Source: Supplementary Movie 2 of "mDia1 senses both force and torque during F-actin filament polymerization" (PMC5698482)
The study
A cell-free experiment with purified proteins (rabbit muscle actin and a GST-tagged mDia1 fragment, GST-mDia1ΔN3, no profilin). The authors use transverse magnetic tweezers to pull on single actin filaments carrying formin at the barbed end, and follow filament length at different forces.

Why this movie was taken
It is a sample recording of one of the tethering designs. The filament is held near its other end by an NEM-HMM-coated polystyrene bead stuck on the coverslip; the formin-bound barbed end is attached to an anti-GST-coated superparamagnetic bead, which the magnets pull at a small angle above the surface. Experiments used 500 nM G-actin. Greyscale, 50X, single panel, no fluorescent marker; bead position is the readout of filament length. The paper links the sample movies to trajectories at two forces, but the forces, bead size and pulling direction here are not given, and nothing labels which bead is which. Printed clock 0 to 29 s, 296 frames (about 0.1 s apart); scale bar 10 µm.

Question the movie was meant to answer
Does the tethered bead's position change under applied force, and if so, in which direction, how fast and how steadily?

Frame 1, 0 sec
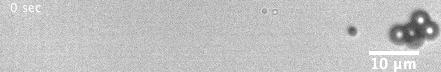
A formin dimer sits on the barbed end of a single actin filament and is the living joint of this system. From other work, the two FH2 domains of mDia1 encircle that end and step along as subunits add, so the formin stays attached while the filament grows beneath it. With no profilin here, monomers must come straight from the 500 nM G-actin, a concentration above the usual barbed-end critical concentration. Each subunit lengthens a filament by about 2.7 nm, so an unloaded end would probably gain only a few tenths of a micrometre in 29 s. The experiment asks whether tension through the formin changes that rate, as it might by favouring an FH2 conformation that admits subunits.

The filament itself is too thin to see without a label, so its length must be read from the beads. The lone dark bead, about 9 µm from the nearest bead of the cluster, is probably the magnetic bead holding the formin. The larger, bright-centred beads probably include the NEM-HMM anchor, which binds the filament's side without walking. The gap would then roughly report the tethered length, but one frame cannot show whether the filament is taut, loaded or growing.

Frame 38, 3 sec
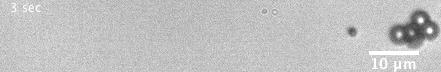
The filament shows no measurable length change in these first three seconds: the gap between the lone bead and the cluster holds to within about 0.1 µm. That does not mean the formin has stopped. At the slow unloaded rate expected without profilin, the FH2 dimer would add only some tens of nanometres in this time, too little to resolve here. Fast elongation or shortening, or loss of the tether, would have shown as a run of the bead along the filament axis, and none occurs.

The lone bead does jitter, by roughly 0.3 µm across the presumed filament axis but much less along it, while the cluster stays still. That argues against the bead being stuck to the glass and supports its role as the tethered, formin-carrying bead. A taut filament would give this pattern, resisting stretch but letting the bead swing sideways with thermal motion. A few frames cannot give the force.

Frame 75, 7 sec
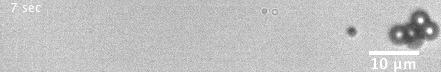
The filament has lengthened by at most a few hundredths of a micrometre. Over these four seconds the lone bead keeps its distance from the cluster to within about 0.1 µm and ends roughly 0.05 µm farther out. Taken from the start, that averages about 7 nm/s, or two to three subunits per second, close to the limit of what can be read. Slow, unaccelerated elongation through the FH2 dimer remains possible, as does a paused end. Sustained fast growth or depolymerisation is not.

The lone bead remains clearly mobile. Its largest swing, near 6.5 to 7 s, carries it about 0.5 µm from one side of the presumed filament axis to the other and back toward the middle within a second. A bead stuck to the glass would not do this, so a bead held by a taut filament is the better reading: the filament resists stretch along its length but lets thermal kicks push the bead sideways.

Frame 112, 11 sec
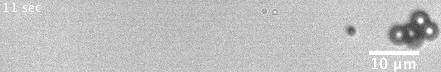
The filament may be starting to lengthen measurably, at about the rate expected of an mDia1-bound end without profilin. Along the presumed filament axis the formin-bearing bead ends about 0.1 µm farther from the cluster than at 7 s, and about 0.17 µm farther than at the start. If this is growth, it averages about 15 nm/s, or five to six subunits per second, and needs no force-driven acceleration.

The gain is not smooth. Much of it comes within a few tenths of a second just before 10 s, during a sideways swing that takes the bead about half a micrometre across the axis between 8.3 and 9.9 s. The swing itself would account for only about a hundredth of a micrometre. Slack being taken up, or a slight shift of the tether at either bead, could therefore look the same as a burst of subunit addition. Continued outward drift would favour growth through the FH2 dimer.

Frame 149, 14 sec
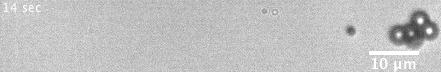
The filament nearly holds its tethered length over these 3.7 seconds, gaining about 0.02 µm. That alone is too small to trust, but the whole record so far has gained about 0.19 µm, or 13 nm/s. This equals about five subunits per second, near what is expected of mDia1 at 500 nM actin without profilin. The gain has come unevenly, so slow elongation through the FH2 dimer is a good candidate but small shifts of the tether are not excluded. Sustained fast elongation or shortening is.

The bead swings sideways by roughly 0.5 µm early on and returns within a second, while its distance along the axis barely changes. This further supports a mobile bead on a taut tether: thermal kicks push it sideways and tension brings it back. If the swings are purely thermal and the filament is about 9 µm long, their average size, near 0.13 µm, corresponds to a pull of roughly 2 pN, good only to within a factor of about two. The formin's grip on the barbed end appears to persist.

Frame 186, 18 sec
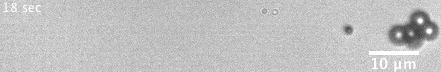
The tether, lengthening only slowly until now, suddenly pays out. The formin-bearing bead holds position until about 17 s, then moves about 0.5 µm away from the cluster by 18.5 s without returning. The cluster moves less than 0.01 µm over that run, so this is not stage drift, and it far exceeds the bead's earlier jitter along this axis. The outward direction also suggests the magnets pull the bead away from the cluster.

The run averages roughly 0.3 µm/s, equivalent to about 120 subunits per second, more than twenty times the earlier rate. A free barbed end at 500 nM actin would add only about six, so ordinary elongation through the FH2 dimer cannot explain this, and force-accelerated growth would have to be extraordinary. Possible causes are a raised force that straightened the filament, or filament slipping free of the NEM-HMM or a sticking point. Full detachment is unlikely, since under piconewton forces a released bead would leave much faster. A continued steady run would favour growth; a new plateau, slippage or straightening.

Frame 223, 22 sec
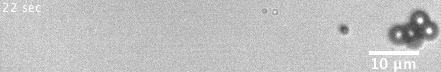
The tether keeps lengthening, in runs separated by a near-pause. The formin-bearing bead moves about another 0.9 µm away from the cluster: at roughly 0.25 µm/s until 19.4 s, at less than 0.1 µm/s for almost a second, then at nearly 0.3 µm/s. A single slip or straightening should have ended in a plateau, so the run counts against those.

The bead still swings sideways as much as during the slow phase, on a similar tether length. The pull therefore has not risen much, which weakens a force step as the trigger. Nor can simple gating supply the rate: from other work an mDia1-bound end is already open about 95% of the time (PMC6056239), so forcing it fully open would gain only a few per cent, yet this run equals roughly 90 subunits per second.

Continuous sliding of the filament through the NEM-HMM contacts would explain it. But in the study's companion recording, with formin on the glass and no NEM-HMM bead, the tether lengthens at a similar 0.2 µm/s. So this speed does not require an anchor that slips, and fast growth stays open.

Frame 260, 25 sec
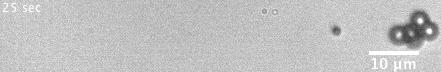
The tether now lengthens at an accelerating, interrupted rate. The formin-bearing bead gains about 1.5 µm: it slows to 0.1 µm/s around 23 s, recovers to about 0.25 µm/s, and from 25 s runs at 0.6 to 0.7 µm/s. It ends with a sudden step of about 0.3 µm in a tenth of a second. The cluster stays fixed.

Read as growth, the run after 25 s would need about 240 subunits per second, and the last step over 1,000, if the printed clock is real time. Binding of 500 nM actin to a free barbed end supplies about six, so the step at least is almost certainly mechanical. A plausible guess is that the filament slips at its anchor, since each lost NEM-HMM contact would load the remaining ones and speed the slide.

The bead's sideways position fits this loosely. It wanders outward by about 0.4 µm until 24.2 s, then shifts back by about 0.5 µm by 25 s, just as the run speeds up, as it might if the point of attachment had moved. Growth at the formin may continue underneath, but bead position cannot isolate it. Imminent detachment would show as a still faster departure.

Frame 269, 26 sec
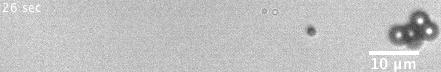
The tether probably fails here. The sudden step at 25.9 s finishes with another 0.2 µm in one frame, making nearly 0.6 µm in about 0.2 s. The formin-bearing bead then almost stops, creeping outward by only about 0.1 µm over the next 0.6 s. This burst and arrest looks like a slip at an attachment that catches again.

The hold ends abruptly near 26.7 s. In two successive frames the bead jumps 2.4 and then 2.3 µm straight away from the cluster, which stays fixed. Growth cannot do this: it would need over 800 subunits in each 0.1 s. The speed, about 23 µm/s, is what a free bead about 2 µm wide would reach under roughly 0.4–1 pN against fluid drag, depending on how much the nearby glass adds.

The break could be at the FH2–barbed-end grip, the GST–antibody link, the NEM-HMM contacts or within the filament; bead position cannot say which. From other work, piconewton tension speeds mDia1's dissociation from the barbed end by orders of magnitude (PMC5969902), so the FH2 grip is a serious candidate. Continued fast departure would confirm release.

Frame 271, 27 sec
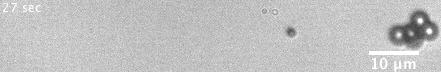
The release suspected at 26 s now looks real: the formin-bearing bead keeps travelling away from the cluster, gaining about 2.2 µm and then 1.9 µm in successive frames, some 4 µm in about 0.2 s, with almost no sideways swing. The cluster stays fixed. A slip that caught again, as the one at 25.9 s seemed to, should have stopped the bead, so that alternative weakens. Growth through the FH2 dimer is excluded, since this would need about 700 subunits or more per frame.

The bead moves at roughly 20 µm/s, slightly below the 23 µm/s of its first two free steps and probably set by magnetic pull against fluid drag. For a bead about 2 µm wide this speed implies roughly 0.4–1 pN, depending on how much drag the nearby glass adds. The small unevenness could reflect thermal motion, changing height or irregular frame timing.

The bead may still carry formin, with or without filament, so the point of failure remains unknown.

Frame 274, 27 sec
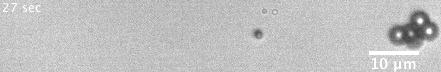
The formin-bearing bead is now almost certainly free, towed by the magnets with only fluid drag opposing it. It covers about 6.6 µm in 0.3 s, in near-equal steps of 2.1–2.3 µm per frame, while the cluster stays fixed. A filament sliding through NEM-HMM contacts would probably move more unevenly. A constant speed near 22 µm/s means drag balances the pull, roughly 0.4–1 pN for a bead about 2 µm wide near glass.

The guess of about 2 pN from the sideways swings at 14 s is a little higher. The two methods agree to within their uncertainties, since bead size, wall drag and tether length are all assumed, so the pull was probably near 1–2 pN during both phases.

The comparison helps with the earlier run: at 0.1–0.7 µm/s the bead moved at least 30 times slower than now, and even the brief step at 25.9 s was several times slower. The tether therefore still carried most of the load. This excludes free drift then, but does not separate growth from slippage.

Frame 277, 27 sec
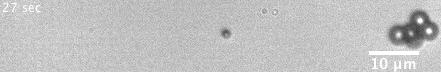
The formin-bearing bead is still being towed freely, so the tethered filament no longer reports anything about mDia1. The bead moves another 6.5 µm or so away from the fixed cluster in about 0.3 s, in steps of roughly 2.0, 2.1 and 2.4 µm. The slightly longer last step is close to the reading error. The speed, near 22 µm/s, matches the previous interval, so the force of about 0.4–1 pN inferred then stands and seems nearly uniform along this path.

The bead now lies about 34 µm from the cluster, almost four times its starting distance. A filament still paying out through the NEM-HMM contacts would have to be exceptionally long, which makes that alternative very unlikely. The bead's sideways steps of 0.2–0.3 µm per frame are about what free diffusion gives a 2 µm bead, as expected without a tether.

Any filament left at the anchor would now be unloaded. Which link broke is still unknown, since an unlabelled filament on either bead would be invisible.

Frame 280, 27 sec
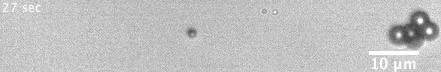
The formin-bearing bead remains free, and nothing new about the filament or mDia1 can be read from it. It travels another 6.8 µm or so from the fixed cluster in about 0.3 s, in steps of roughly 2.2, 2.1 and 2.5 µm, reaching about 41 µm away. The mean speed, near 23 µm/s, is only slightly above the last interval. The magnetic pull may rise a little as the bead nears the magnets, but the difference is within reading error, and the earlier estimate of 0.4–1 pN stands.

The bead looks slightly paler, with a brighter centre, than when it was tethered. It is probably shifting a little in height, as expected if the magnets' small upward angle lifts it once the filament no longer holds it down. Any change is small enough that wall drag should still slow the bead. Its sideways steps, now 0.2 µm or less, remain compatible with free diffusion.

The bead shows no recoil or slowing, so any filament still attached to it is trailing without a surface anchor. Which link failed remains unknown.

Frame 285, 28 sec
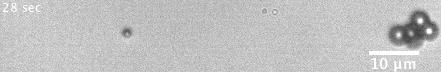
The formin-bearing bead is still running free, now slightly faster, and its motion reports magnetic pull and drag rather than anything mDia1 is doing. It covers about 13 µm in roughly 0.5 s, in steps of about 2.3–2.8 µm, and lies some 54 µm from the fixed cluster.

The mean speed, near 26 µm/s, is about 15–20% above that just after release, so the rise I put within reading error last time is probably real. The pull may strengthen toward the magnets, though it would probably change little over a few tens of micrometres. The magnets' small upward angle is the likelier cause: the bead keeps growing paler with a brighter centre, as it would while leaving its earlier focus, and a rise of only about 1 µm off the glass would cut wall drag enough to explain the speed. The force estimate therefore stays at roughly 0.5–1 pN for a bead about 2 µm wide.

Any filament remnant on the bead adds no restraint that shows as slowing, so the failed link remains unidentified.

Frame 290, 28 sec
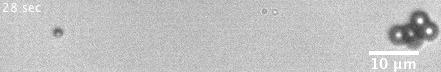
The formin-bearing bead is still being towed freely and a little faster, so its motion tells us about magnetic pull and drag, not about the mDia1-bound filament end. It covers about 13.9 µm in roughly 0.5 s, in steps of 2.6–3.1 µm, and now lies some 68 µm from the fixed cluster. Its sideways steps, 0.4 µm at most, remain compatible with free diffusion.

The mean speed, near 28 µm/s, is about a quarter above that just after release, which strengthens the case for a gradual rise. Drag falling as the bead lifts off the glass, a strengthening pull, or both could explain it; 0.5–1 pN still fits a bead about 2 µm wide.

The lack of slowing does not rule out a filament remnant: a trailing 10 µm filament could add a third or more to the bead's drag, hidden without a calibrated force. The failed link therefore remains unknown.

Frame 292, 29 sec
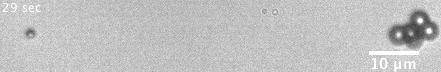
The magnetic bead is still being towed freely, with no sign of re-tethering, so mDia1's behaviour remains unreadable. The bead moves about 5.5 µm farther from the fixed cluster in two steps of roughly 2.7 and 2.9 µm, with sideways steps of 0.3 µm or less, and lies about 74 µm away. Its mean speed, near 28 µm/s, matches the last interval, so the gradual rise does not visibly continue, though two steps cannot show a plateau. The 0.5–1 pN estimate stands.

Calling this the formin-bearing bead since release was too sure: if the GST–antibody link broke, that formin dimer stayed on the filament.

The useful record therefore ended near 26.7 s. For the first 17 s the tether lengthened by about 0.2 µm, near the four to five subunits per second expected of mDia1 without profilin. It then lengthened by roughly 3.3 µm, mostly at 0.1–0.7 µm/s with one sudden step. That is too fast for ordinary elongation at 500 nM actin. Slippage best explains the step, but the smoother run could be slippage or fast growth.

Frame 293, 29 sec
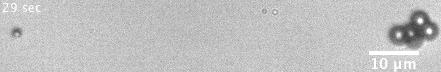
The magnetic bead is still being towed freely, and nothing about the filament or mDia1 changes in a way this movie can report. In a single frame step, the bead moves another 2.7 µm or so, reaching about 77 µm from the fixed cluster, with only about 0.2 µm of sideways motion. That is near 27 µm/s and within the recent range, so drag still balances the magnetic pull. One step cannot show whether the earlier slow rise in speed has ended.

The bead neither slows nor recoils, which makes recapture by a surface-bound filament very unlikely. If the magnets did not move after release, a similar pull of about 1 pN probably acted on the tether just before it failed. It probably also acted during the first 17 s, because the bead's sideways swings were about as large then as during the later lengthening. A large force increase would have narrowed them, though a modest one could hide. The exact force history and the broken link remain unknown.

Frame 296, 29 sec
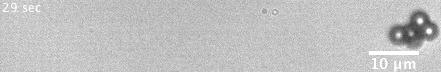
The magnetic bead is towed out of view, still free, which ends the record with no sign that the filament was caught again. It moves one more step of nearly 2.8 µm, to roughly 79 µm from the cluster, at the same 27–28 µm/s as before, and is gone in the next frame. The steady speed up to the edge means it left under magnetic pull rather than by sticking or sinking.

This long directed run strongly supports the first note's guess that the lone bead was the magnetic one. The cluster has shifted by only about 0.1 µm as a block, probably with the stage, so if it contains the anchor, that bead never came off the glass. The failure lay somewhere between the two beads: NEM-HMM, filament, FH2 grip or GST–antibody link.

Before release the net motion was always outward. A slow phase fits ordinary mDia1-driven elongation, while the later run was too fast and uneven to read confidently as growth.

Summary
In this system an mDia1 FH2 dimer holds the barbed end of one actin filament and, from other work, steps along as subunits add. The filament is invisible, so its length is inferred from the gap between the lone bead, almost certainly the magnetic one, and a cluster on the glass that probably contains the NEM-HMM anchor. From 0 to 17 s the gap grew by about 0.2 µm, near 11–14 nm/s or four to five subunits per second, in small uneven gains. That is the rate expected of mDia1 at 500 nM actin without profilin. The bead meanwhile swung sideways by up to half a micrometre, as expected of a mobile bead on a taut filament. From 17 to 26 s the tether lengthened by roughly 3.3 µm, in runs of 0.2–0.3 µm/s with near-pauses, then at 0.6–0.7 µm/s, then in one step of nearly 0.6 µm in 0.2 s. After a hold of about 0.6 s the tether failed near 26.7 s, and the magnets towed the bead away at 20–28 µm/s until it left the field at 29 s.

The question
The movie answers this in part. The bead's position does change, and its net motion is always outward, away from the cluster: slowly from 0 to 17 s (compare 0 and 14 s), in an uneven run of about 3.3 µm from 17 to 26 s, and then in a fast, nearly steady departure (27 and 28 s; gone by 29 s). Only the first two phases can concern the filament, since the last is a freed bead moving against drag. No sustained shortening appears. The first phase is compatible with ordinary growth through the FH2 dimer. The movie does not show whether force changes mDia1-driven elongation: the force is not given, it shows no sign of changing much at 17 s, and the fast run cannot be separated from slippage.

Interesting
1. The tether switched abruptly from slow to some twentyfold faster lengthening without any clear change in the bead's sideways swings, so a large force increase is unlikely. The near 0.6 µm step and arrest look like slippage, perhaps as NEM-HMM contacts were lost, and I am fairly confident of that. I am unsure about the smoother run. In the companion recordings, a tether with no NEM-HMM bead lengthened at about 0.2–0.45 µm/s, and one with biotin-mDia1 and an NEM-HMM bead at only about 11 nm/s, so fast lengthening does not simply follow the anchor. Repeating without G-actin, or with marked filaments, would separate the two: slippage would persist and marks would move past the anchor.

2. The link failed under a pull of roughly 1–2 pN, judged from both the tow speed and the sideways swings, assuming a bead about 2 µm wide. The weak point could be the FH2 grip, the GST–antibody link, the filament or the anchor. From other work, piconewton tension speeds mDia1 dissociation by orders of magnitude (PMC5969902), so the FH2 grip is a serious candidate. I am confident of release, but not of the site. Labelling actin and formin in different colours would show what stays on each bead.

3. The held bead swung sideways several times more than along the filament. Those swings could report the tension on the formin in each tether. My confidence is moderate, because the tension they give agrees with the tow speed only within about a factor of two to four. Repeating at known forces would test it: sideways variance should fall as force rises.

